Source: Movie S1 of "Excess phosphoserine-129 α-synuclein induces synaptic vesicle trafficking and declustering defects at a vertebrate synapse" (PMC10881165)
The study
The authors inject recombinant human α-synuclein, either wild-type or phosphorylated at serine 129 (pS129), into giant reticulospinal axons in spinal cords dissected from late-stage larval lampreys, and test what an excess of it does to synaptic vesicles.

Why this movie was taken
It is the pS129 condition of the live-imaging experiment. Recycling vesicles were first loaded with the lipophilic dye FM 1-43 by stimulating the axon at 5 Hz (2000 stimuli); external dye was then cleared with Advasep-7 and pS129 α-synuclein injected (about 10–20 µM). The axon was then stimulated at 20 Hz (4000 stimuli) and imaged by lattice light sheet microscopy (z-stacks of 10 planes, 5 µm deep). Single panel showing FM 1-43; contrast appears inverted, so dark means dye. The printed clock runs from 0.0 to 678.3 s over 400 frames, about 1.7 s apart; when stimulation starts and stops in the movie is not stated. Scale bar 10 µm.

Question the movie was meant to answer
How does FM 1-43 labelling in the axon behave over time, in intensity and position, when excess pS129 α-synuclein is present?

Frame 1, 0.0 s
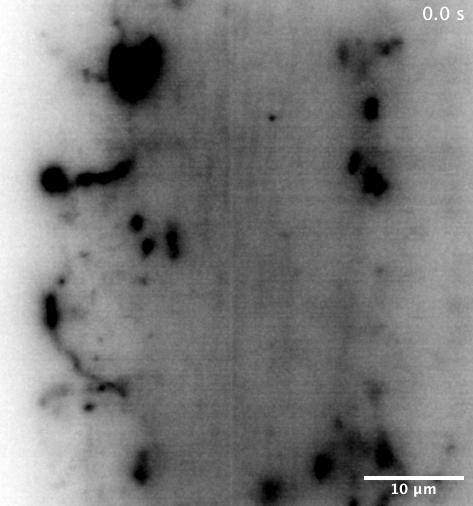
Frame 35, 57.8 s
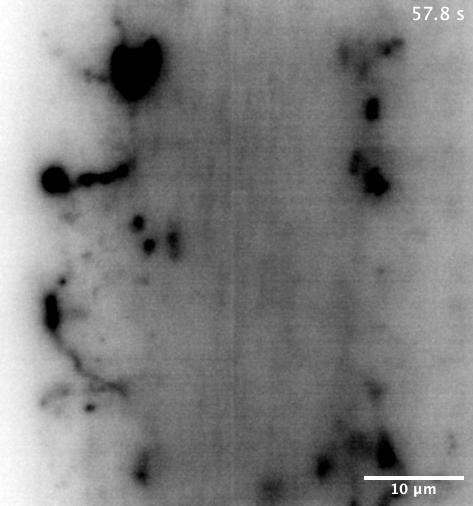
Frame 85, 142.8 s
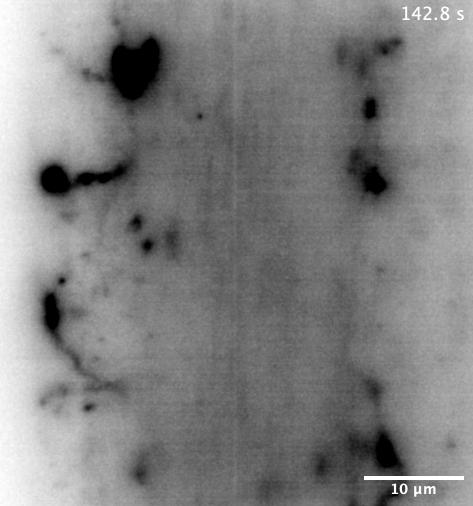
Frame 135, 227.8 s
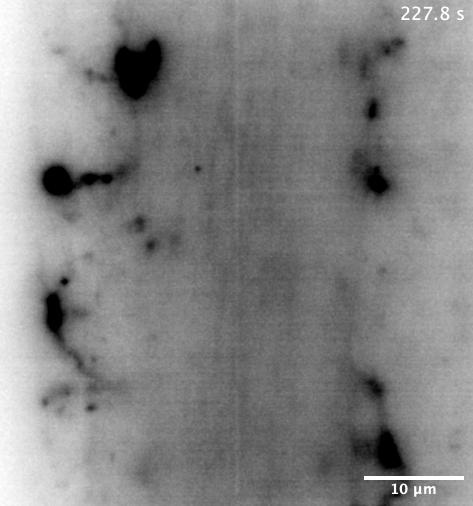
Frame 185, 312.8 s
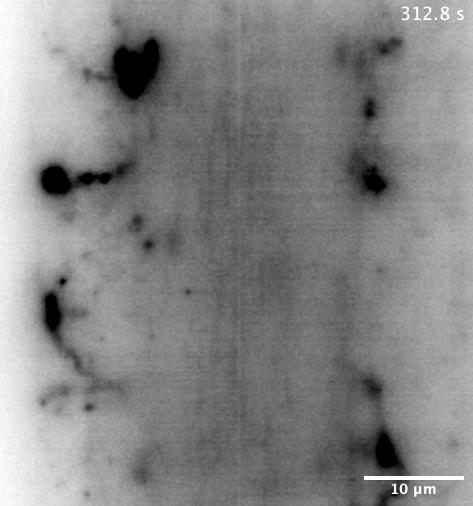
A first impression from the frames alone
Compact FM 1-43 packets travel tens of micrometres along the axon core, strongly biased in one direction. Seen: three bright puncta (frames 1-32, 48-218 and 311-377) and several fainter ones cross the field as compact spots. The notes measure about 0.3 to 1 µm/s. Known: recycled vesicles at these synapses normally rejoin their local cluster, and speeds like these fit microtubule motors better than diffusion. Inference: membrane recycled during loading has entered a long-range transport route, perhaps as endosomes or multi-vesicle packets. This could be a directed arm of declustering, or ordinary endosomal traffic that the dye reveals. No packet is seen leaving a cluster, so its origin is unknown.

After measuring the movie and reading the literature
Dye packets stream one way along an axon
In one lamprey giant axon injected with phosphorylated alpha-synuclein, 17 of 18 tracked dye packets in the axon core ran the same way for 10 to 50 micrometres, and such movement was already present when filming began; what drives it, and whether the protein causes it, was not tested here.

What cannot be tested here comes first: there is one pS129 movie, no drug, no marker for motor or cargo, and no mark for the cell-body end. Cause and mechanism are therefore inferred.

What is seen is firm. Subtracting a running median reveals dotted paths across the field and parallel slanted lines in kymographs. In the axon core 18 tracks run at least 10 µm; 17 go toward the bottom of the frame (p=1.4e-4). Shuffling the frames leaves 0 or 1 such track. The bright packets move almost ballistically while the field drifts about half a pixel. One nearly stops for 170 s and then continues in the same direction.

Some measurements narrow the claim. Over the whole field 3 of 24 fragments go up, including a bright packet along the left margin that may lie in another process. Three packets appear just above a cluster, contrary to the first reader, but 12 of 19 core fragments enter near a frame edge and 2 are already moving at frame 1, so the source of most is unseen.

The particles are the paper's own result: microclusters induced by pS129, up to 1.2 µm/s, counted against controls, with speeds 'consistent with fast axonal transport'. Movie S2, without pS129, shows no moving streak. My tracker gave 1-3 hits there, within the shuffled range of 0-3, while main-movie data matched for interval and noise gave 6 core tracks in each of two segments. Contrast is not calibrated between the movies and the dimmest spikes were missed. In Fig 9M the groups overlap slightly (highest WT 10, lowest pS129 8).

Two features are left as new for this one axon. The first is direction. In hippocampal axons recycling vesicles make short unbiased actin bouts, whereas VAMP2 microtubule cargo is about 90% one-way (PMC7578807). The lamprey core resembles the second, suggesting membrane committed to transport; but FM-labelled traffic in that study resisted nocodazole, so microtubules remain an assumption. The second is timing. Packets move from clock 0, and at least 11 of 18 starts fall outside any single 200 s train. Within the likely train there are 3 of 18, no different from an even rate (p=0.31, low power). Earlier 5 Hz loading could have made the packets, so this does not refute a need for activity.

Motor transport is likely (about 70%); pS129 diverting membrane into it is possible (about 20%). A decisive test would mark the cell-body end, count packets before, during and after the train in buffer, WT and pS129 axons at 1.7 s, and add nocodazole or latrunculin.

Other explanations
1. Vesicle microclusters released by pS129 (the paper's view), possibly carried by motors: about 40%, overlapping the best explanation. For: Fig 9M counts; 3 packets appear beside a cluster. Against: 12 of 19 core fragments enter near a frame edge and 2 are already moving at frame 1, so most are not seen leaving any cluster.
2. Ordinary endosomal traffic revealed by dye, without a pS129 effect: about 20%. For: no difference detected between likely train and other time (3 v 15 starts, p=0.31; low power). Against: Movie S2 has no streak although noise- and interval-matched main data give 6 tracks; Fig 9M. Caveats: S2 is one axon, a narrower field and uncalibrated contrast; spikes of 6 grey levels were recovered 0/12, 10 levels 7/12, 15 levels 12/12, and many real faint packets are only 16-20. Fig 9M is 3-4 axons per group, and the highest WT axon (10) exceeds the lowest pS129 axon (8).
3. Axoplasmic flow from injection pressure or a leak: about 10%. For: one direction. Against: one packet nearly stops for 170 s, one reverses, speeds differ sixfold.
4. Particles outside the axon: about 5% for the core, higher for the left margin; no axon marker in the movie.
5. Noise or mis-linking: rejected for the core set (19 real v 0-1 shuffled).

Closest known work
Nearest: PMC10881165 (opened), same movie and particles. Left as new: direction bias (17 of 18 core tracks, one axon), 10-50 µm run lengths, and movement before and after any single 200 s train.
PMC7578807 (opened): recycling vesicles (quantum dots, FM 1-43) in ~1 µm actin bouts, little bias, nocodazole-resistant; VAMP2 microtubule cargo ~90% in one direction. Differs: cultured hippocampal axons, no synuclein.
PMC2908741 (opened): mobile vesicle packets shared between terminals, bidirectional; same in bypassing synapses, differs in lacking bias.
PMC5427517 (opened): activity raises retrograde CTB endosome flux, no significant anterograde movement; differs in label, cell and hours of chase.
PMC9152131 (opened): activity raises Hrs endosome motility in mixed directions.
PMC6385319 (abstract only): Rab5 endosomes bidirectional with retrograde bias.

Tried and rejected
Drift, duplicate frames and chance linking do not explain the core tracks. The coarser 5 s tracker without a length cut is noisy (13-18 real v 3-9 shuffled), so I do not use its counts alone. I tested for a packet burst during the train: none (3 of 18, p=0.31). I considered that Fig 9K might show the pass-through packet f61-118; its path is about 25 px too far left, so I dropped this. Cluster destaining could not be compared with packets because the display saturates and background subtraction failed. My earlier wording 'start rate lower during the train' is withdrawn as not significant; 'S2 has no track' is replaced by the counts given.

